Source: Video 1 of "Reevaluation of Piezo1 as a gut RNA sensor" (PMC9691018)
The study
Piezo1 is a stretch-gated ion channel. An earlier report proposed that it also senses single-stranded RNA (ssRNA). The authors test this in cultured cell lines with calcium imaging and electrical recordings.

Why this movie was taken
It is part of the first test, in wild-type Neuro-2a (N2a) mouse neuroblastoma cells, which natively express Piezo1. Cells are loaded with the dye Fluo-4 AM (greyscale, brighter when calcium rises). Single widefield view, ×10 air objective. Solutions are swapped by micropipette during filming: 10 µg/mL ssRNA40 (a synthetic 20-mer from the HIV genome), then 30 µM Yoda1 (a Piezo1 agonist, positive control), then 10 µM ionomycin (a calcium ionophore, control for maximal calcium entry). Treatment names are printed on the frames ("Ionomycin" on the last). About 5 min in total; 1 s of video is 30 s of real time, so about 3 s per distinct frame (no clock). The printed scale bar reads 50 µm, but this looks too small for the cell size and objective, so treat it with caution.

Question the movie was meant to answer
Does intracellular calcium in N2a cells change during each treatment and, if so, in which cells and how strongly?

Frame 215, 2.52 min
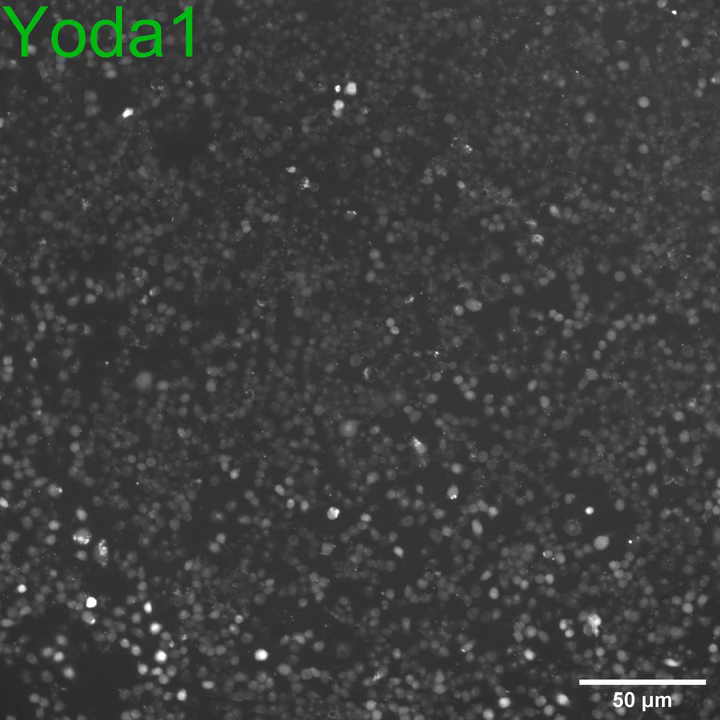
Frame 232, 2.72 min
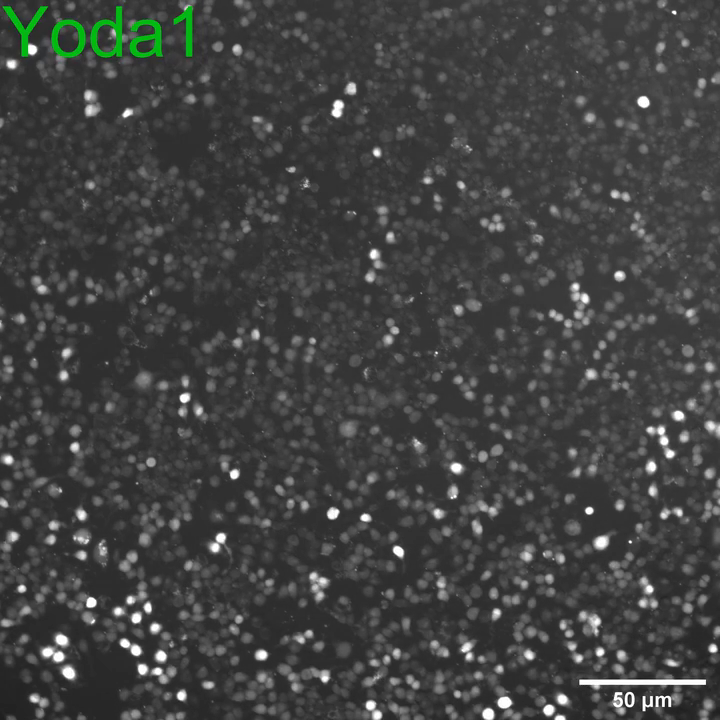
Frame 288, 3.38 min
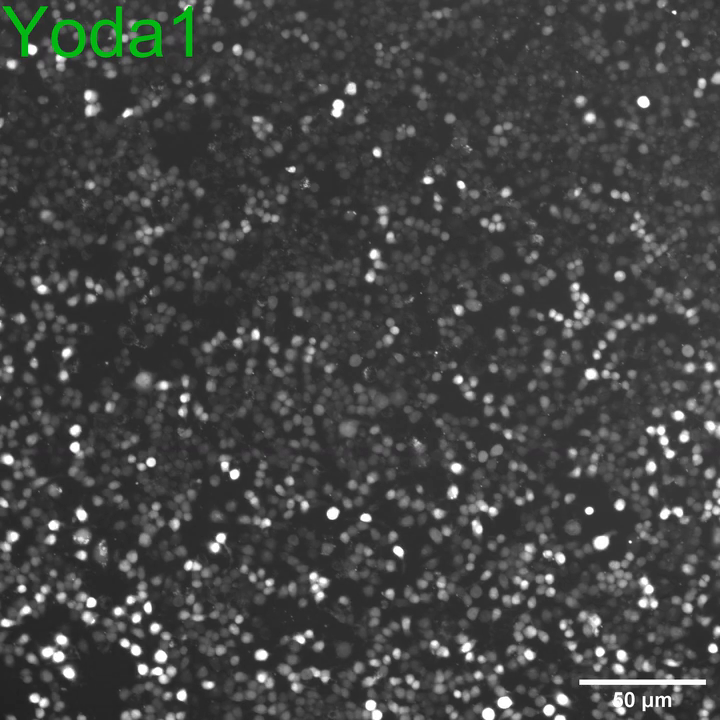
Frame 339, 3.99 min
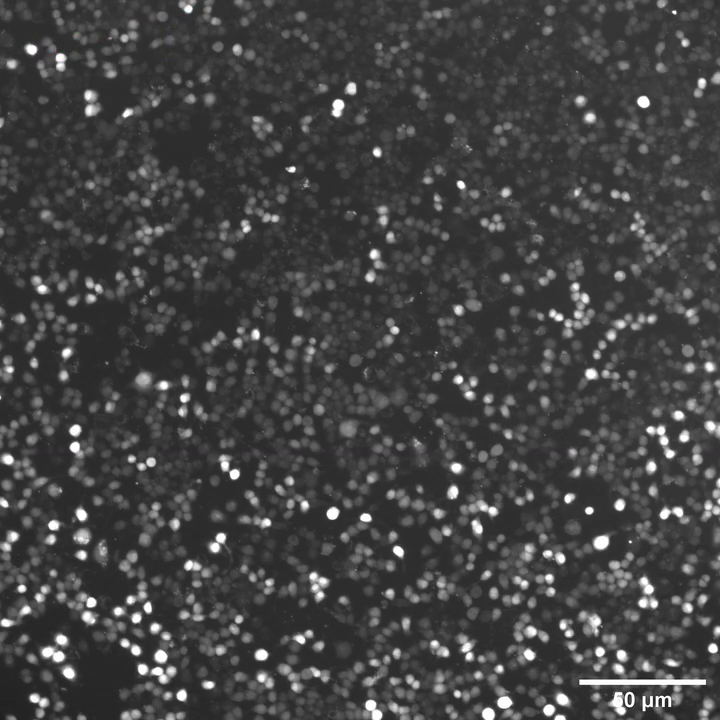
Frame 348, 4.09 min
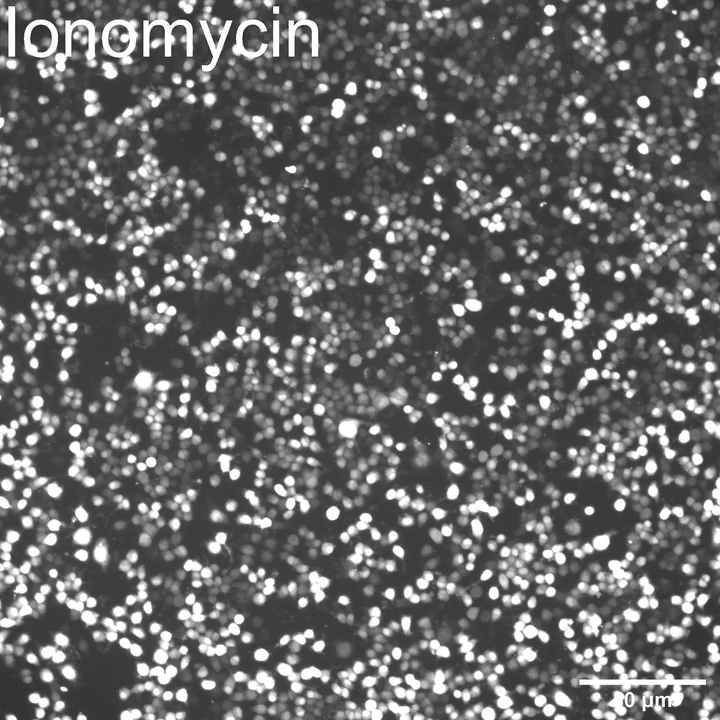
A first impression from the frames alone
A dense region of N2a cells barely answers Yoda1 but answers ionomycin. Seen: many upper-field cells stay weak for about 90 s of Yoda1 and then brighten clearly within seconds of ionomycin, so they hold working dye and have calcium headroom. Not explained by the background, which treats N2a cells as one Piezo1-expressing population. Inference: functional Piezo1 may vary with local crowding, membrane tension or cell state. Uneven drug dose, illumination, focus or dye loading remain rivals, because the same region is also dimmer at rest.

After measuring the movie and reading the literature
Weak Yoda1 responders lose ionomycin signal faster
In one dish, cells near the top respond somewhat less to a Piezo1-activating drug but are not more crowded, and 124 of 160 very weak responders also lost over 40% of their later ionomycin signal within about 50 seconds, against 1 of 131 strong responders; why is untested.

What cannot be tested comes first: this is one field in one recording, with no pump blocker, ratiometric dye or Piezo1 measurement, and none of the three other movies opened contains Yoda1. Cause and repeatability stay open.

The first reader saw a dense upper region of N2a cells that barely answers Yoda1 yet answers ionomycin, and suggested that functional Piezo1 varies with crowding, tension or cell state. Only part holds. The Yoda1 rise grows several-fold from top to bottom in 1390 cells, but resting and ionomycin brightness grow too, and ionomycin is clipped in 24% of top and 68% of bottom cells. In matched unclipped cells a residue survives: ratio 0.12 in the top band, 0.19 in the next, 0.18-0.32 below. It is not monotonic, the middle-left is as weak as the top, and bands explain about 5% of variance. Most upper cells respond: 65% exceed dF/F0 0.5, against 78% in the lower half. The upper field is not denser and neighbour count predicts nothing.

The more informative pattern is per cell. Of 531 usable cells, 124 of 160 very weak Yoda1 responders retained less than 0.6 of their ionomycin signal after about 50 s, against 1 of 131 strong responders; rho is 0.73, with a shuffled null within 0.09. It holds at top, middle and bottom, and clipped cells go the same way where they are informative. Ten weak cells retained 0.85 or more, so it is not a rule. With retention controlled, height no longer predicts the Yoda1 ratio; among near non-responders, retention still depends on height.

My reading, an inference, is a cell property such as calcium clearance acting on both drugs. Dye leak before Yoda1 does not predict retention. The main rival is that strong Piezo1 responders keep calcium entering after ionomycin; Fig. 1B, where the mean declines without Yoda1 and stays nearly flat after it, fits that. Uneven dose also remains: the lowest band rises fastest, although background disturbance runs left-right.

The paper says virtually all N2a cells respond and plots the spread in Fig. 1C without discussing it. Its baseline panel appears to be a crop omitting the upper third. Yoda1 signal is lost in Piezo1-knockout N2a (Fig. 5). The nearest paper opened, on red cells, already names pumps as shaping Yoda1 calcium readouts; what is left as new is the per-cell pairing. The paper's ssRNA conclusion is untouched.

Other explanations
1. Persisting Piezo1 current, i.e. real Piezo1 variation (0.30). For: Yoda1 signal is Piezo1-dependent in N2a (Fig. 5B); in Fig. 1B the vehicle trace, without Yoda1, declines after ionomycin while the ssRNA40-then-Yoda1 trace is nearly flat. Against as the whole story: retention varies with height among cells with almost no Yoda1 response; subtracting the Yoda1 plateau leaves rho 0.64, not decisive because the dye is non-linear.
2. Uneven drug delivery (0.15). For: hand pipetting, and Methods concede poor dispersion in some recordings; the lowest band rises fastest (33% of final rise at frame 219, against 19-23% elsewhere); less of both drugs at the top would give both effects. Against: background disturbance at frame 219 is mainly left-right (37-41 left, 45-52 right) while the response has almost no x dependence (rho 0.01-0.05; up to 0.10 on the frame-343 normaliser); onset is in the same frame in all bands; similarity is gone beyond about 25 px.
3. Illumination, loading, focus, clipping (0.10 as sole cause of the ratio gradient; the main cause of the visible contrast). Ionomycin/rest is flat at 4.4-5.5 while both rise downward.
4. Crowding (below 0.05): no relation. Membrane tension was not testable.

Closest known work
Nearest opened: PMC12384225 (passages): red cells vary in Yoda1 response with age and channel expression, and calcium pumps (mainly PMCA4) are named as shaping the Yoda1 calcium readout. Same: readout reflects channel plus extrusion. Differs: red cells, no per-cell pairing with ionomycin decline. Left as new: that pairing, in 531 N2a cells of one field.
PMC8346046 (opened, passages): fluorescent calcium reports integrated change, not channel activity alone; K562 cells, no pairing.
PMC11942067 (opened, passages): PIEZO1 mRNA lower in stem-cell spheroids than 2D; not N2a, not within one dish.
PMC7016988 (abstract only): PMCA4 knockdown reduces calcium clearance; no Piezo1.
PMC7313462 (abstract only): Yoda1 responses vary with neuron size class.
Ten title-and-abstract searches found no report of the per-cell link; a link plotted only inside a paper would be missed.

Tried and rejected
Crowding: no relation. Delayed upper dose front: onset in the same frame everywhere, though the lowest band rises fastest. Drift: at most 0.1 px. Shared denominator: shuffled null 95% range -0.08 to 0.09 against 0.73. Leftover additive Yoda1 signal: rho 0.64 after subtraction. Selection of unclipped cells: same direction in 663 clipped cells, though the brightest third is nearly all still clipped (68/74, 73/73, 74/74) and uninformative. Pre-existing dye leak: rho 0.03; leak against ratio is weak (-0.09, p 0.04) and leak is slightly greater lower down (rho -0.16), opposite to the gradient. Clonal patches: not claimed, resting brightness shows the same neighbour similarity. A check failed on syntax and was rerun as a check.

